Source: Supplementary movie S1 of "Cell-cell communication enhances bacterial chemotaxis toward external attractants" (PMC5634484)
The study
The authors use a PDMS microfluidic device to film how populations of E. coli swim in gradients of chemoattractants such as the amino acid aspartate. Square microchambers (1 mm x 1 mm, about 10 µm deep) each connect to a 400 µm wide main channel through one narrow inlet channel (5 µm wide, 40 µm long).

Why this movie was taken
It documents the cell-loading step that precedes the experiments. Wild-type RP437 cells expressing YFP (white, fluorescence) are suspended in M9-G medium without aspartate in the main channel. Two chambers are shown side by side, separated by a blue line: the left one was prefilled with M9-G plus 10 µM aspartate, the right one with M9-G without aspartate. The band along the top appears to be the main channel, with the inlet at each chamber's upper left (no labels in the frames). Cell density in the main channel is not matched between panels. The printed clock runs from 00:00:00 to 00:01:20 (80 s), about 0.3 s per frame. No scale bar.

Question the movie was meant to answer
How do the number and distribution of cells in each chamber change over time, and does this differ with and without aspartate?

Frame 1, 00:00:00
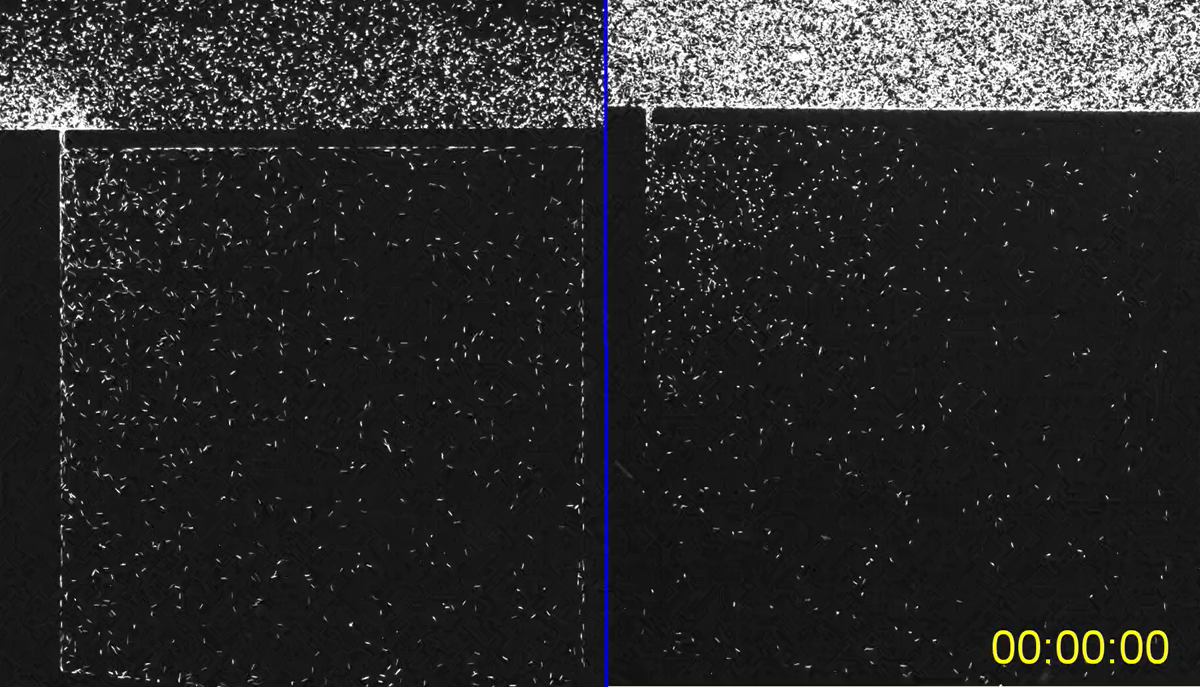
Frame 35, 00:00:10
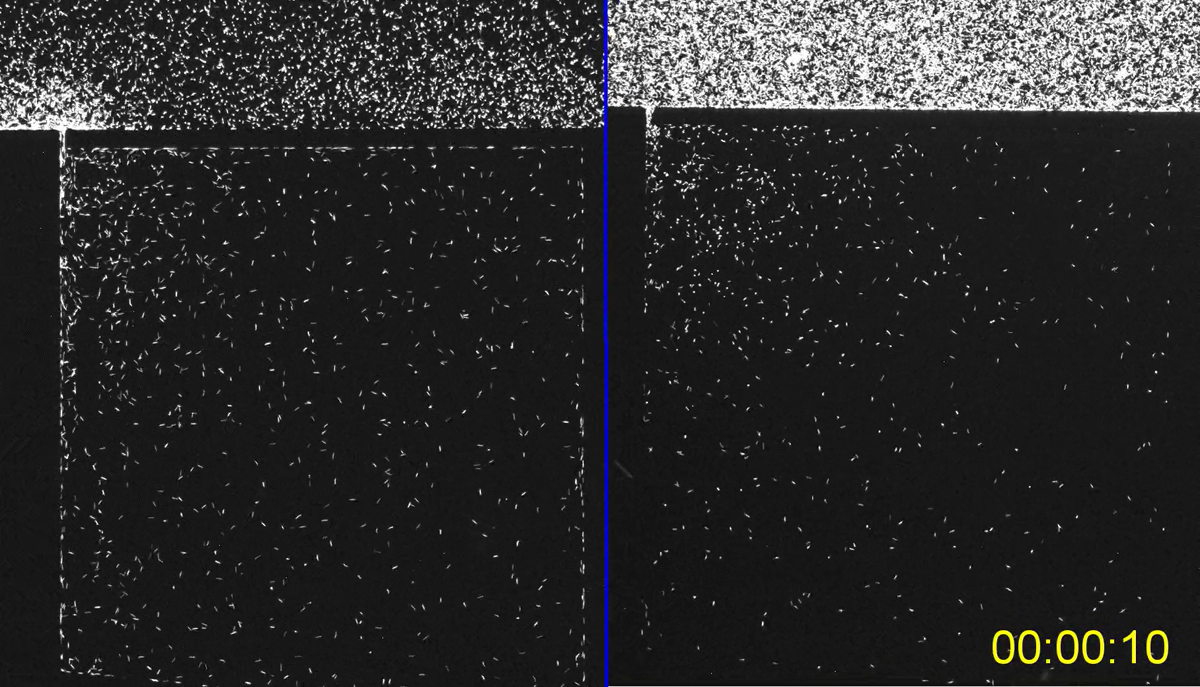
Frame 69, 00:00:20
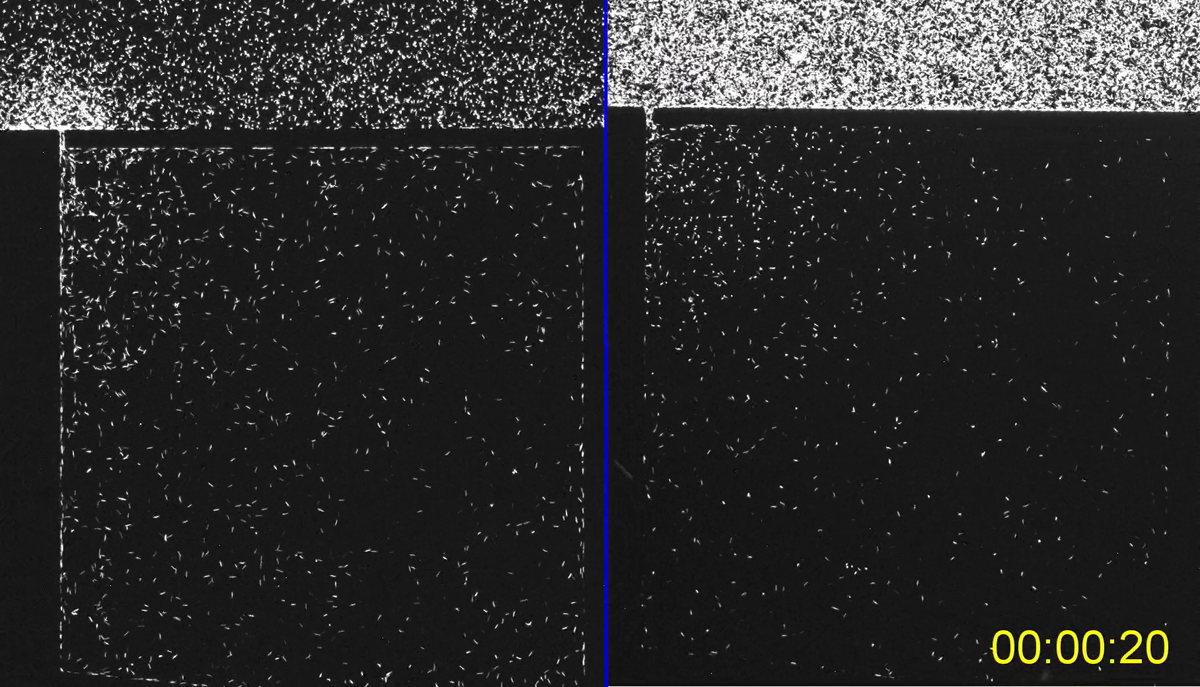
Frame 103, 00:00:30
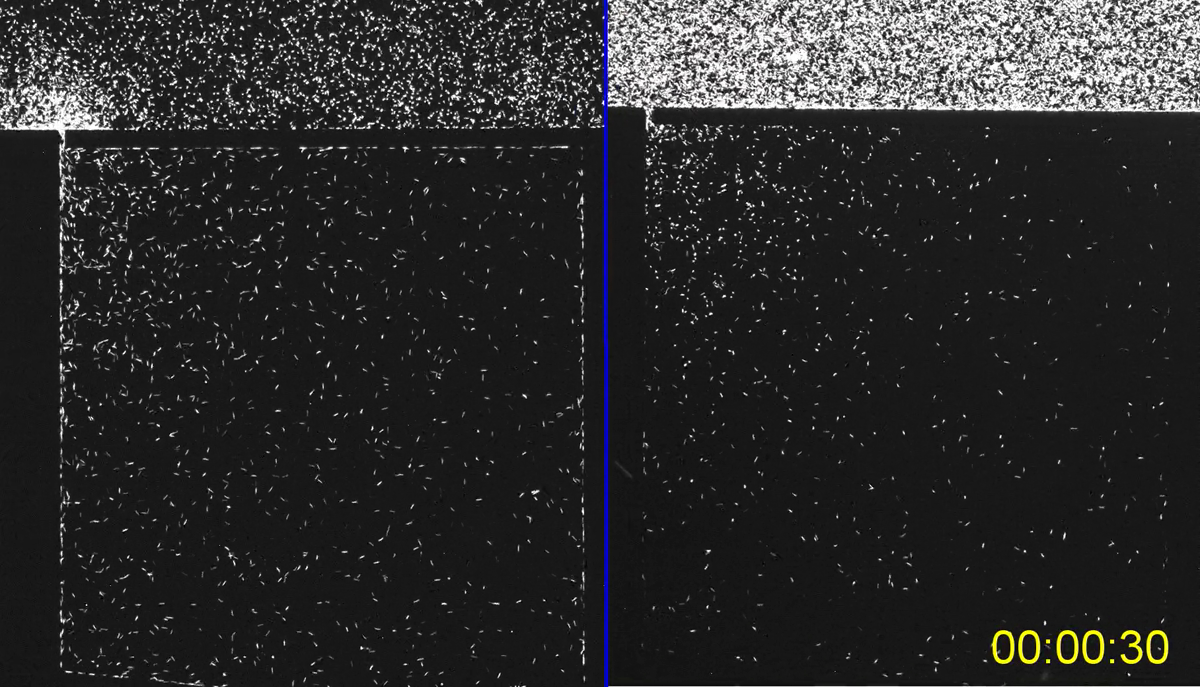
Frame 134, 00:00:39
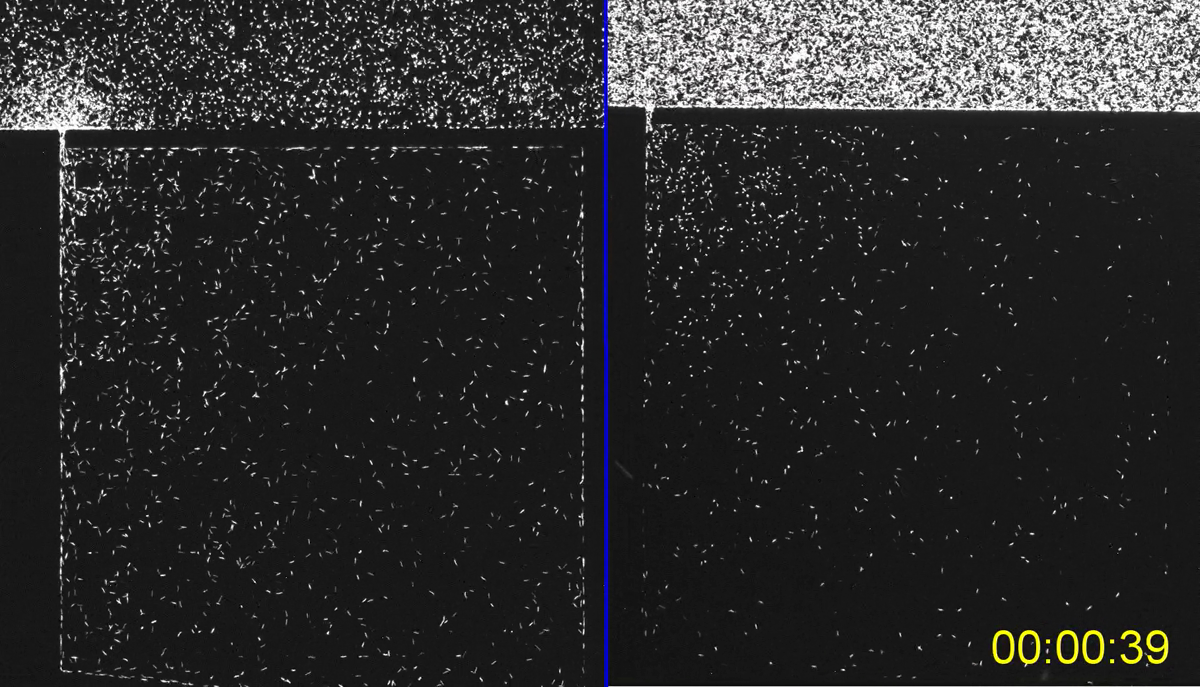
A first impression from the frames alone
Non-swimming cells sit near the inlet and creep inward together, so the control patch may record fluid seepage rather than random swimming. Seen: the control patch keeps nearly the same extent and density for 80 s. The notes record that about a third of its cells hold position from frame to frame and creep away from the inlet at roughly 0.1-0.4 µm/s, more slowly with distance. Established: motile E. coli should spread a patch this size within minutes, and non-swimmers cannot cross an inlet against diffusion unless carried. Inference: slow inflow, perhaps from water uptake or evaporation through PDMS, carried non-motile cells in. The control is then partly a flow assay, and true random entry of swimmers is smaller than the counts suggest.

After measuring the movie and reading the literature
Non-swimming bacteria creep inward in the control chamber
In the one chamber filmed without attractant, about a third of the bacteria near the entrance do not swim, and 44 of 49 that could be followed throughout crept away from the entrance at about 0.17 micrometres per second, most likely because liquid is slowly seeping in.

The first reader saw something real. In the one chamber without aspartate, about a third of the cells within 300 µm of the inlet do not swim; 64 of 66 non-swimmers at the start lie in that zone. They jiggle like loose Brownian particles. Of 49 followed throughout, 44 moved away from the inlet, at a mean of 0.17 µm/s, with no sideways bias (27 of 49); 19 moved beyond Brownian noise outward and none inward. Fixed pillars stayed still.

Slow inflow is the likeliest cause (about 75%), but this is inference. No beads or non-flagellated cells were filmed, and I could not resolve flow in the inlet. Several measurements count against a simple point source. Speed does not follow 1/r. For the 49 full-length cells a uniform drift fits as well as a radial one, although direction does follow azimuth better than chance (p=0.016). In the aspartate chamber the few loose cells show no clear creep (9 of 16).

What would drive the inflow is open. The reader proposed water loss through PDMS. In S2, minutes after a medium change, non-swimmers beyond 300 µm still creep outward (46 of 52 in the last window) at 0.011-0.014 µm/s without clear decline, but those within 300 µm do not (28 of 49). A drift as strong as in S1 would have been recovered. So strong permanent seepage is unlikely in that run; a weak one may exist. Relaxation of pressure or PDMS deformation after loading fits the larger S1 rate, but that rate did not fall during its 80 s.

The claim that the control records seepage rather than swimming goes too far. About two-thirds of patch cells and almost all deeper cells swim. A rough conversion, resting on the poorly fitting 1/r law, suggests flow might have carried about 17 cells against 78 reported; non-swimmers themselves rose by only about 5. Any correction would enlarge the aspartate effect.

The paper already says that non-motile cells get trapped in this corner without aspartate, and that ceiling deformation causes an inflow, tracked with non-motile cells, fading in one or two minutes. The figures I opened (1, 2, 4, S1, S2) do not plot the control. Nearest outside paper opened is PMC9599855, on microchambers drying through PDMS. What remains new is the measured share and creep in this control and a weak late creep in S2: a modest caveat of a known kind.

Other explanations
1. Water loss through PDMS as main driver: about 30%. For: no decay in S1; S2 creep persists without clear decline over four late windows (0.012, 0.011, 0.013, 0.014 µm/s; an earlier, looser tracking gave 0.017 falling to 0.007); an estimate from memory gives the right order of magnitude. Against: S2 is about 10x slower, and near its inlet 28 of 49 is no drift. Different run and flow state, so not decisive.
2. Uniform drift, such as settled cells on a tilt: about 15%. For: uniform beats radial in 68% of bootstraps for the 49 full-length cells. Against: fixed pillars exclude stage motion; direction follows azimuth, p=0.016 and 0.0002.
3. Weak swimmers or pushing by swimmers: about 5%. Against: D about 0.3 µm²/s, common outward direction, 0 of 49 significantly inward.
4. Stuck to glass: excluded for the 19 of 49 that individually moved beyond noise; as a group they jiggle.
5. Control is a flow assay rather than random swimming: about 5%. Against: about two-thirds of patch cells and nearly all deeper cells swim; inlet streaks run both ways, asymmetry 1.78, 1.02, 1.18.

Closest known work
PMC5634484 (source, opened): nearest. Same: non-motile cells at the inlet corner in this movie, and inflow seen with non-motile cells. Left as new: the size of the non-swimming share (about a third near the inlet), the creep measured during loading (44 of 49), and a small creep in S2 persisting well beyond the stated one or two minutes.
PMC9599855 (opened at passages): nearest outside paper. Same: water loss through PDMS dries microchambers, watched with 1 µm beads. Differs: no inlet inflow, bacteria or chemotaxis.
PMC2857857 (abstract only): non-motile mutants give false signals in a chemical-in-plug assay; same warning, other assay.
PMC9535858 (abstract only): swimmers help disperse non-motile bacteria through pores; no test of it here.

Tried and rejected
Phase correlation on a scratch failed (10-40 px); wall and pillars used. No deep stuck spots passed threshold as references. Inlet row correlation suggested inward motion, but slant analysis was two-way and gave no bulk speed. Pure 1/r rejected. My earlier statement that S2 creep falls with time was not upheld by stricter tracking and is withdrawn. My earlier reading of the Asp chamber from its two longest tracks is also withdrawn: 9 of 16 is no drift. First S2-S4 tracker gave no output. Searches found no report of this exact effect, titles and abstracts only.

